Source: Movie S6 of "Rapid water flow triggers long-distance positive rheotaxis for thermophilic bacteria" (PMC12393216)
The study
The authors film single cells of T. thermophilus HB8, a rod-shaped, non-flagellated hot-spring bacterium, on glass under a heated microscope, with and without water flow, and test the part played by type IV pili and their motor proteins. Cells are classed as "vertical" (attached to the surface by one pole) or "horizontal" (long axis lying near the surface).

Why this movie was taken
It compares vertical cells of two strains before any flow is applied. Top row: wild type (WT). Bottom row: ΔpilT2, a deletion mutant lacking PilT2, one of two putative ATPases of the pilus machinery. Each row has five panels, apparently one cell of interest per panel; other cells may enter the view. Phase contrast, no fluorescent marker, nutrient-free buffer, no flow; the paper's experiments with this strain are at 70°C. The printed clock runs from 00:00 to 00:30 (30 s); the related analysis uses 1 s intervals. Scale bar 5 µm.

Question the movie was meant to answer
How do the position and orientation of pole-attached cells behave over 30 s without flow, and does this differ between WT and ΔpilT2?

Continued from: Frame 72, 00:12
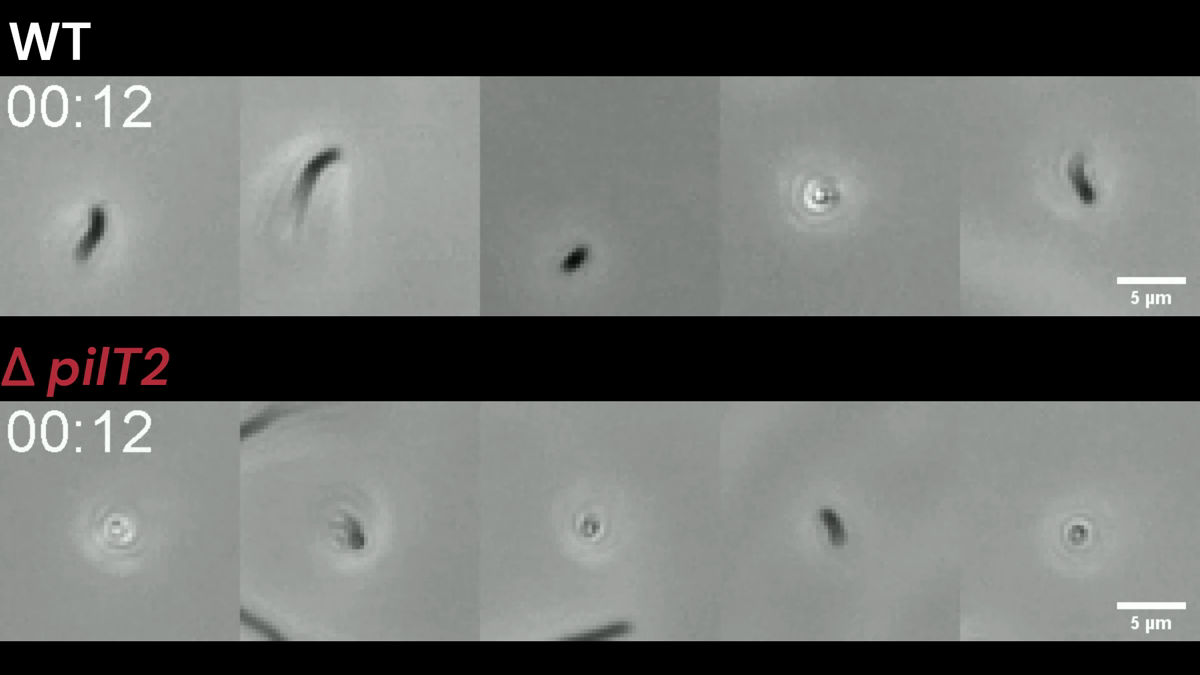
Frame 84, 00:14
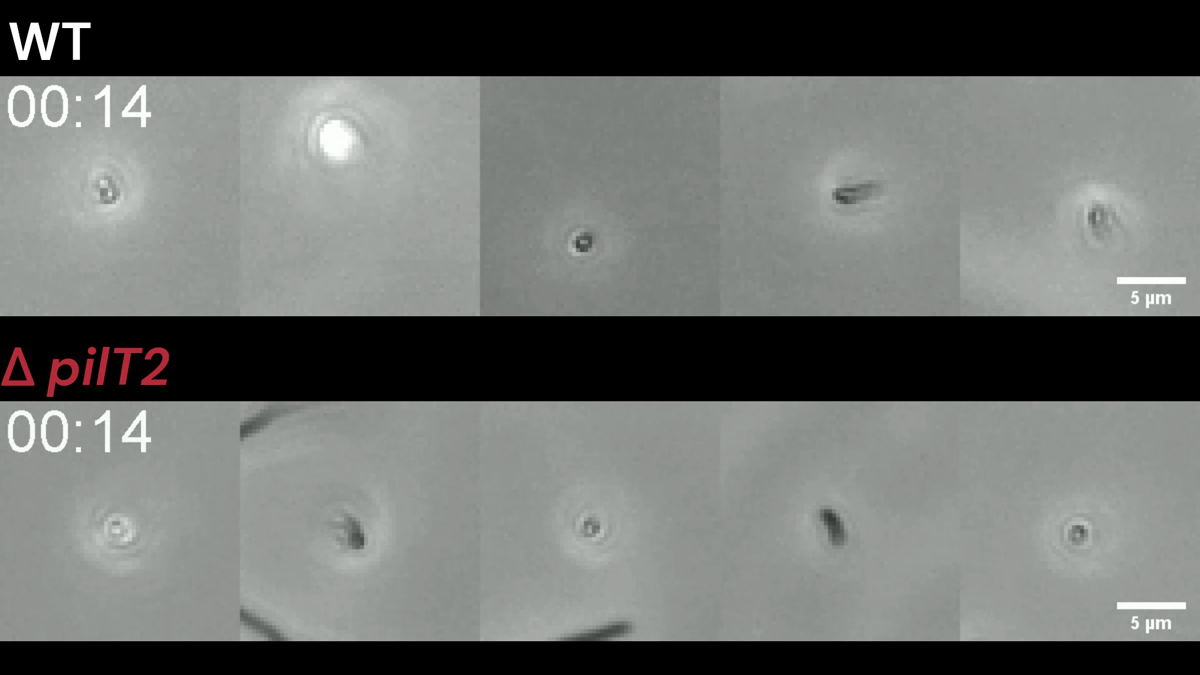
Wild-type poles appear to work as short levers that swing a long body. The second cell stays shallow at 13 s, then stands fully upright within a second, returning to the saturated spot of its first posture, with its pole displaced by less than 1 µm. By my rough estimate, pulling in about 0.3 µm of pilus at the edge of the pole could turn even this roughly 9 µm rod that far, against only a few piconewtons of drag. Pili in other bacteria pull much harder, though none is visible here.

The first cell rises in two steps, its spot ending about 1 µm beyond the former sharp end, so its pole probably also travelled. The third swings about an end held within roughly 0.5 µm, then stands. The fifth rises and tips slightly, while the fourth shifts nearly 1 µm upright and then leans.

All five ΔpilT2 cells remain attached and do not swing. They lack only one of two retraction ATPases (PMC13039148), so the lever may be weakened or its opposing pulls balanced rather than simply unpowered.

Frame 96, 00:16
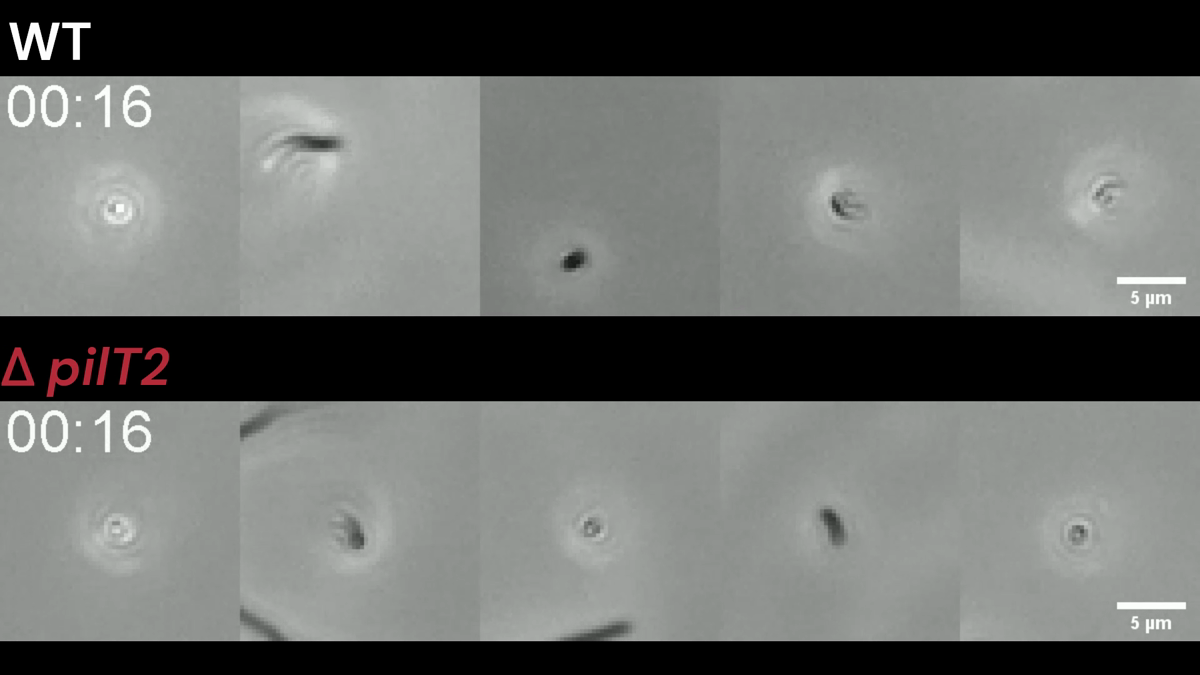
Wild-type cells can carry their attachment point along while standing up, so posture and position seem partly independent. The first cell shows this best. Staying compact and nearly end-on, it shifts about 1.2 µm by 15 s, then about 0.9 µm at roughly a right angle. With so little tilt to shift its centre, the held pole itself has probably moved, as if polar pili anchored on different sides were pulled in one after another, though the pole is hidden under the upright body. A loosened rod could diffuse this far in hot water, but would be unlikely to stay upright. The fifth cell's raised body moves nearly 2 µm, but it passes from one side to the other of the place where its focused pole lay at 12 s, so pivoting could explain it. The third moves about 1.5 µm as it tips slightly, and pivoting may account for that too.

The second cell stays upright at 15 s, its spot shifting by about 1 µm, then drops within a second around a nearly unmoved pole. The fourth swings and lowers, then lifts, its sharp end held.

All five ΔpilT2 cells keep place and angle, as if their hold is not being re-aimed by changing pulls.

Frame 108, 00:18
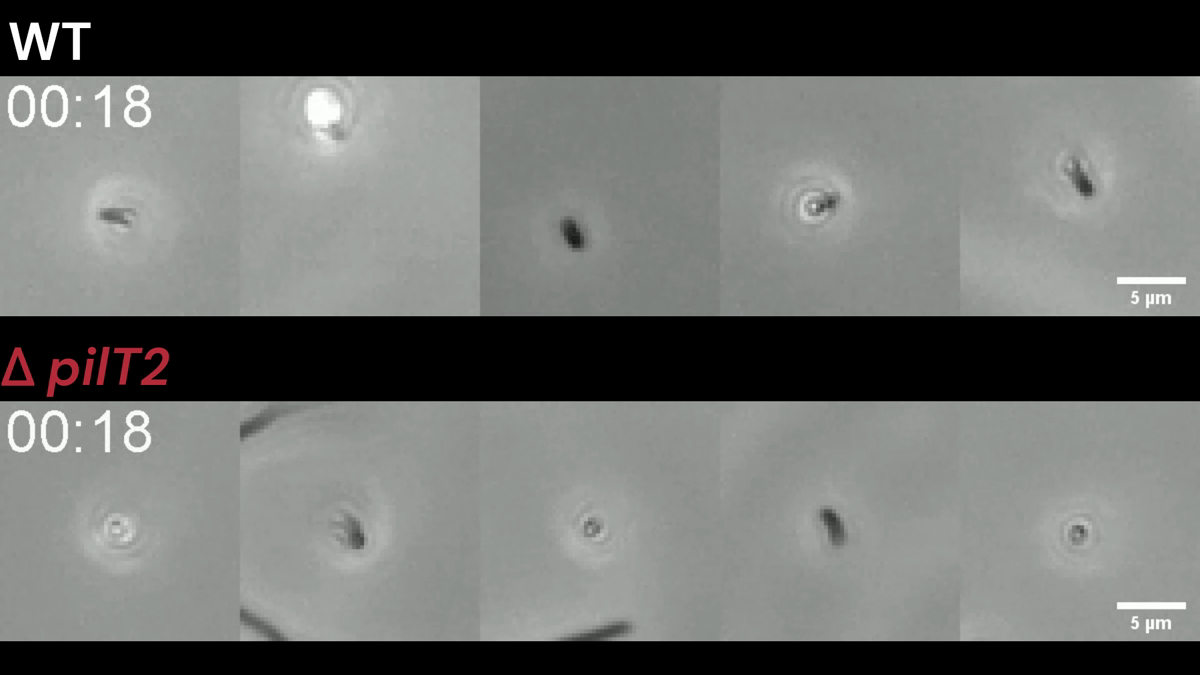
Wild-type cells seem able to lower themselves by pulling the pole out from under the body. The first cell stays upright until 17 s, then leans within a second into a projection about 2.5 µm long. Its former upright spot lies near the middle of that projection, with the sharp end over 1 µm to one side. A fixed hinge would leave one end at the spot, so sideways pilus retraction probably dragged the pole while drag made the body lag. That sharp end is, however, within 1 µm of where it lay at 13 s, so the upright body may instead have been leaning slightly away from a pole that moved little.

Other moves need little pole travel. The fifth lowers by 17 s around the place where its focused pole lay at 12 s. The second stands up in two steps while its pole shifts less than 1 µm; the fourth tips over its pole to lean the opposite way. The third's centre moves nearly 2 µm, mostly after 17 s, but swinging about one nearly fixed end could explain it.

All five ΔpilT2 cells stay unchanged, showing neither type of movement.

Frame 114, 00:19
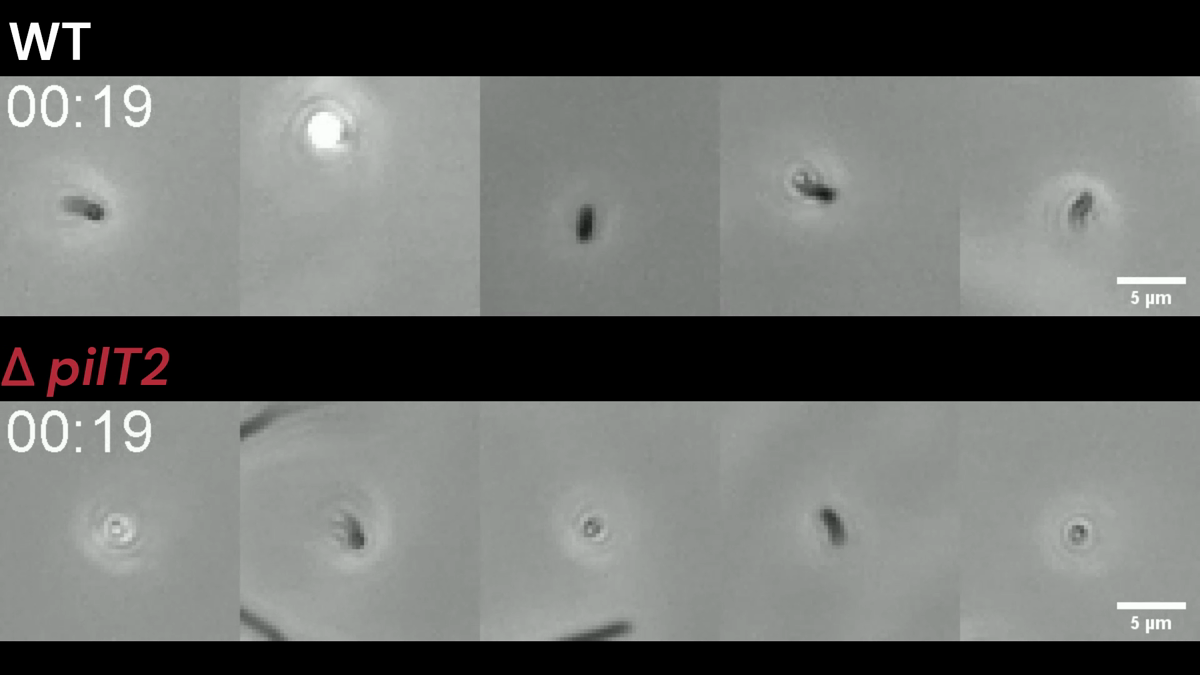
Wild-type cells keep hold of a pole while throwing the body across it, so the held end quickly becomes the next pivot. The first cell flips from one side of its sharp end to nearly the opposite side within a second, while that end stays within about 0.5 µm. If its body is about 4.5 µm long, as its earlier flattest posture suggests, the flip spans roughly 75°, more than I would expect from thermal swinging in a second. Unequal pulling by pili around the pole could drive it, though none are visible.

The fifth cell also swings across its focused pole, and the fourth turns about 50° while lowering. The second becomes steeper, its bright raised part moving toward its attached pole but still lying well over 1 µm to one side of it. The third rotates about 30°, but its steadier end also shifts about 0.6 µm, so some travel probably accompanies the turn.

All five ΔpilT2 cells keep their place and angle.

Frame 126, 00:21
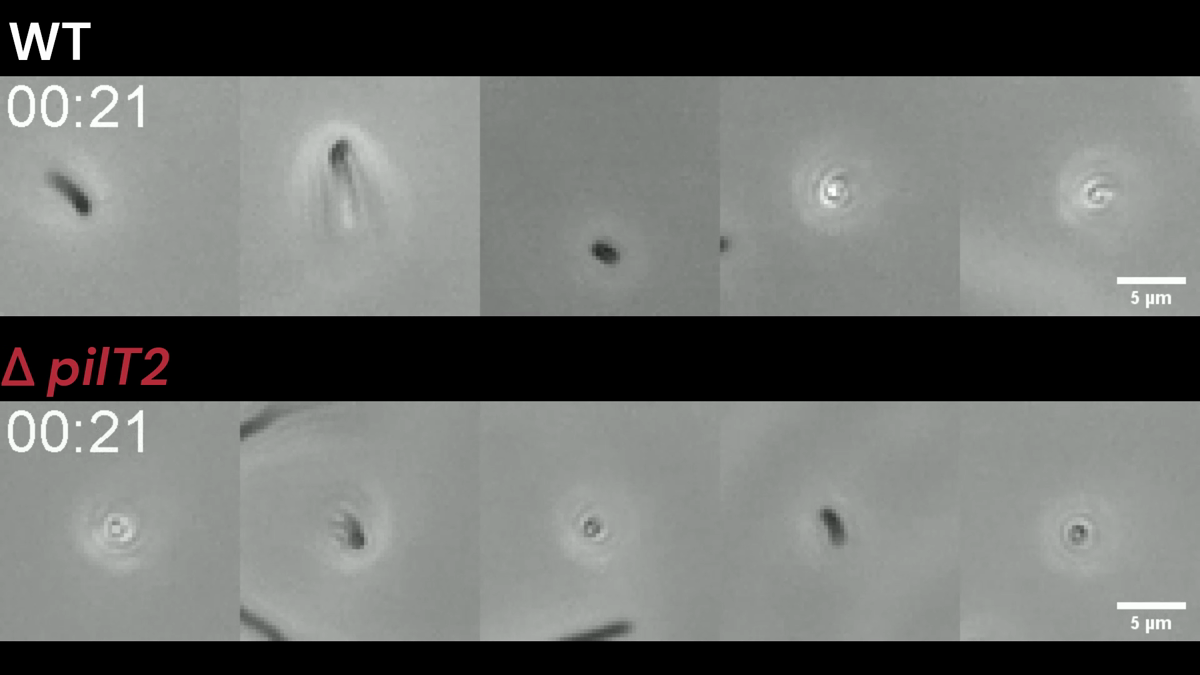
Wild-type cells can lie almost flat without becoming committed to the surface: the polar grip lets the body lift again. The first cell lowers by 20 s into a rod about 6 µm long, its attached pole shifting nearly 1 µm, then foreshortens to just over 4 µm as its far end blurs upward and the pole holds still. Side contact, if made, is evidently weak; pili tugging at the pole probably pry the body up, though none are visible. This cell is longer than I assumed, so its earlier flip spanned nearer 60° than 75°.

The second cell tips in two steps from its saturated upright form to a 6–7 µm projection. The fourth rises in two steps over its focused pole, while the fifth stands up mainly after 20 s. The third's centre travels about 2.5 µm, but swinging about its nearer end could account for much of this.

All five ΔpilT2 cells hold place and angle.

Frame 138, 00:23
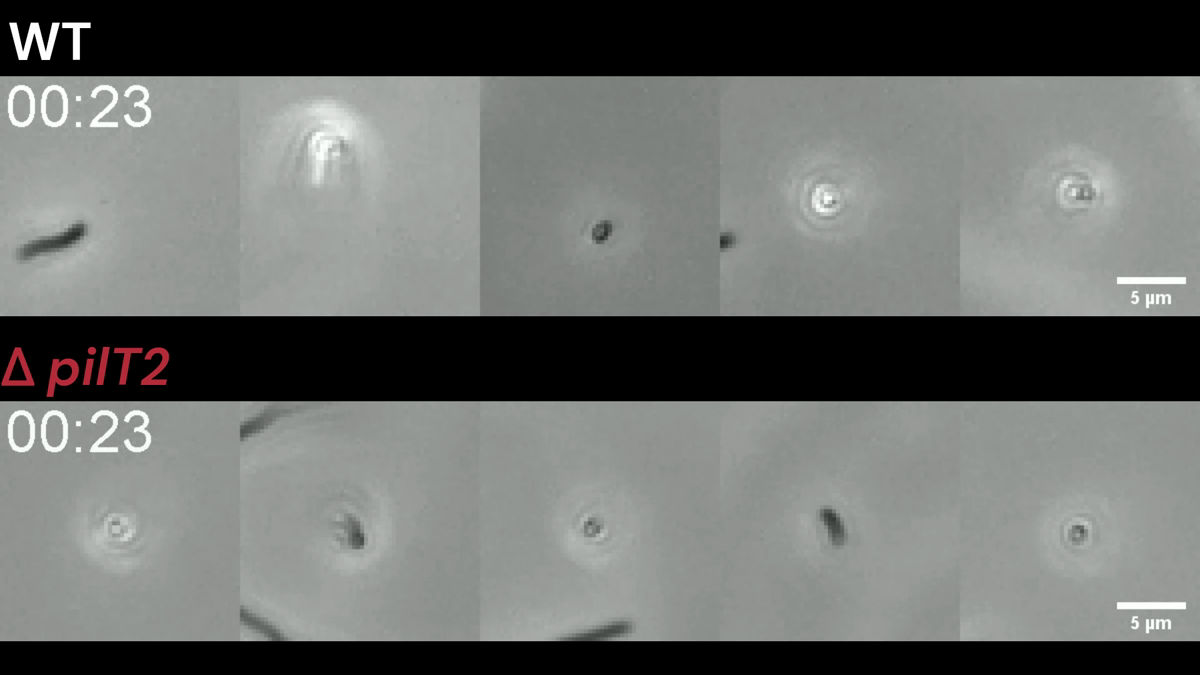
Wild-type cells probably also roll about their long axis as they pivot. The second cell looks only gently curved at 21 s, but by 22 s its focused base and blurred body meet at a clear angle while its attached pole stays almost in place; it then stands up within a second. The first cell likewise changes from nearly straight to sinuous. By my rough estimate, drag of a few piconewtons would bend a bacterial wall only by tens of nanometres, so my earlier idea that the rod bends as it falls is less likely than a naturally curved body turning to show its bend. Blur may exaggerate the angle.

The first cell swings about 75° by 22 s as its pole shifts nearly 1 µm, then lowers around that new site, again as if retraction reset the pivot. The third shifts about 1.6 µm, perhaps mostly by pivoting, while the fourth and fifth move about 1 µm, staying steep.

All five ΔpilT2 cells keep place and angle.

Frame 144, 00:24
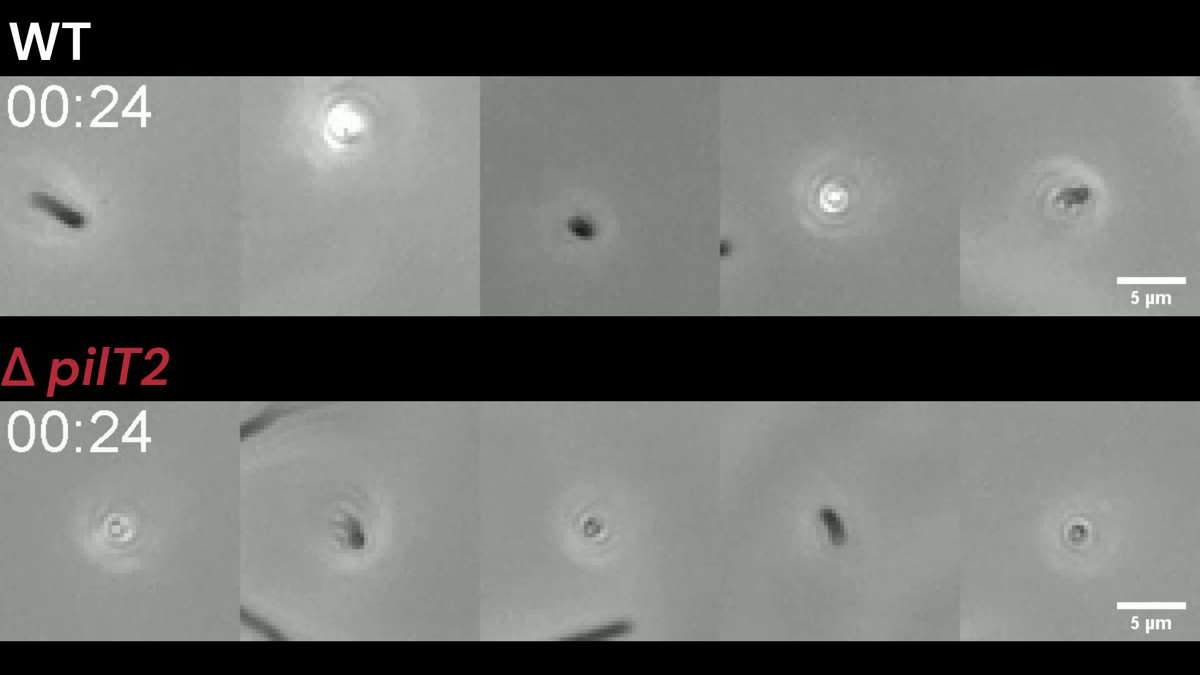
Wild-type cells can stand up while their hold on the glass moves. The second cell becomes a saturated upright spot within a second, and the small dark mark that probably shows its attached pole shifts about 1 µm away from the side the body leaned toward. Drag alone would leave the body trailing and leaning further. A pilus pulling on the far edge of the pole could instead drag the pole outward and lever the body upright in one stroke, though no pili are visible.

The first cell swings about 45° sideways as its sharp pole moves somewhat over 0.5 µm. Its sinuous outline becomes straight, which supports a naturally bent body rolling as it turns. The third swings roughly 90° about a nearly fixed end, accounting for its 1.5 µm centre shift. The fifth lowers from end-on into a leaning rod, while the fourth moves about 0.6 µm upright.

All five ΔpilT2 cells keep place and angle.

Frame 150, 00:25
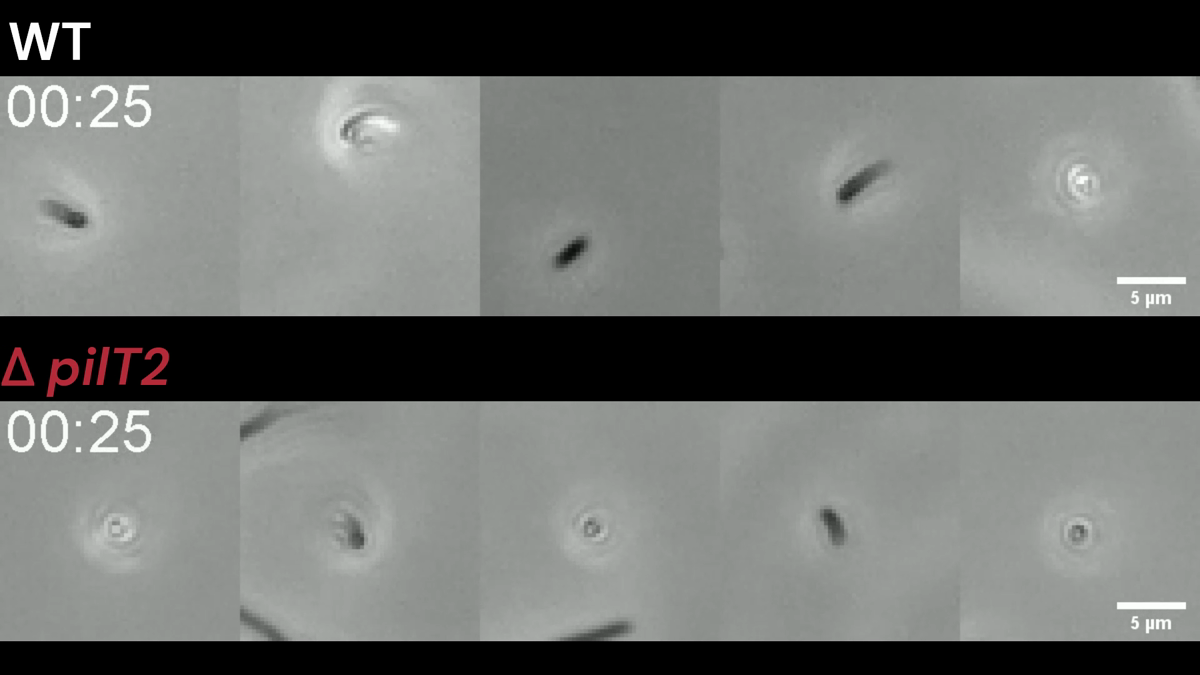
Wild-type cells again use the held pole as a pivot, rising and falling independently within the same second. The fourth tips from end-on to a projection of about 4.5 µm, its sharp base within roughly 0.5 µm of the former spot. If it is about 6 µm long, as its flattest posture suggested, it has dropped nearly 50°. The fifth does the reverse, standing end-on about 1 µm from its former sharp end. The third swings close to 90° around its nearer end and lowers until its 3 µm body is all in focus; the second tips slightly and the first lifts. A dark cell end that had shown at the edge of the fourth panel since 21 s withdraws, probably a flat cell crawling; it lies far from where the fourth cell's first neighbour left view, so it cannot be identified with that cell.

All five ΔpilT2 cells stay still, without even the swing expected of a loose thermal hinge. In several other bacteria, losing the retraction motor leaves surplus pili; many unretracted tethers could likewise stiffen this hold, though direct pole adhesion, or steady opposing pulls through the remaining PilT1, are also possible.

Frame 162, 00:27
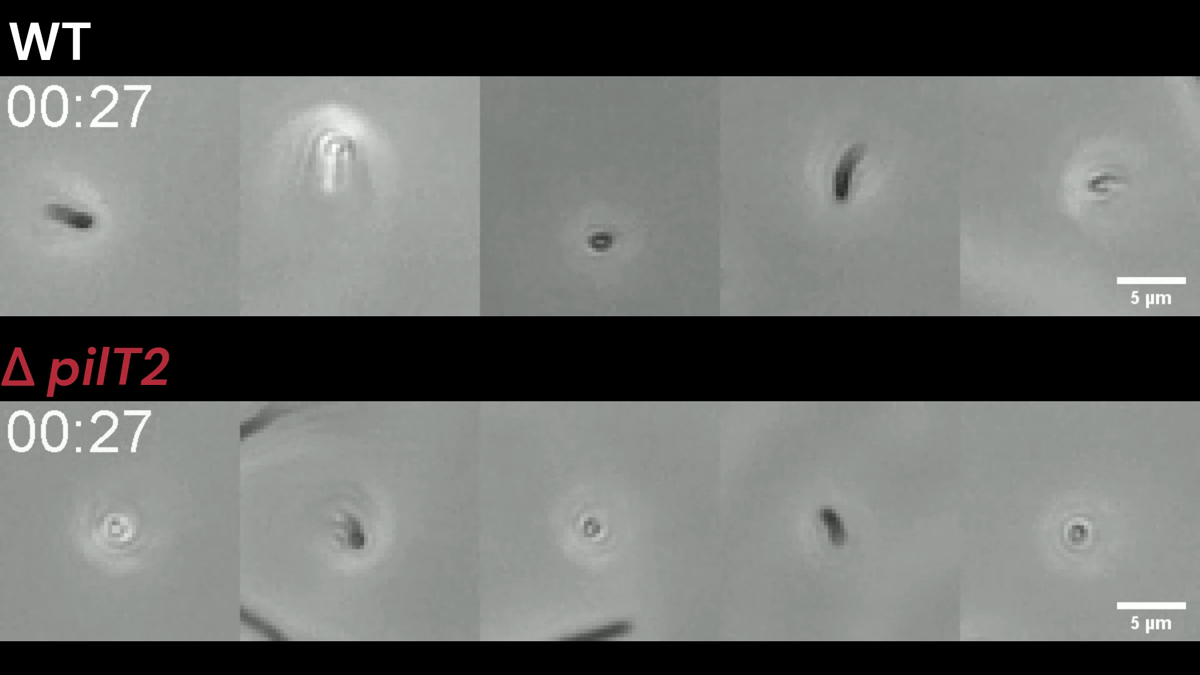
Wild-type cells steer their bodies around a held pole over these two seconds. The steep second cell sweeps its blurred body about 50° in each second, both times in the same direction, as if pulling passed around the attached pole. Two steps cannot establish that sequence, and because the cell is steep, a large change in compass direction needs only a modest swing. A naturally curved body rolling about its axis could add to it.

The third cell stands over one end of its flat outline by 26 s, then its centre shifts about 1.4 µm. Its outline at 27 s is slightly elongated and begins where one end of the 26 s outline lay, within about half a micrometre, so leaning from one side of a nearly fixed pole to the other explains much of the shift. Sideways retraction could have added a little pole travel, though no pili are visible.

The first and fourth lift and then lower over nearly unmoved poles, while the fifth tips one way and swings to nearly the other. All five ΔpilT2 cells keep place and angle.

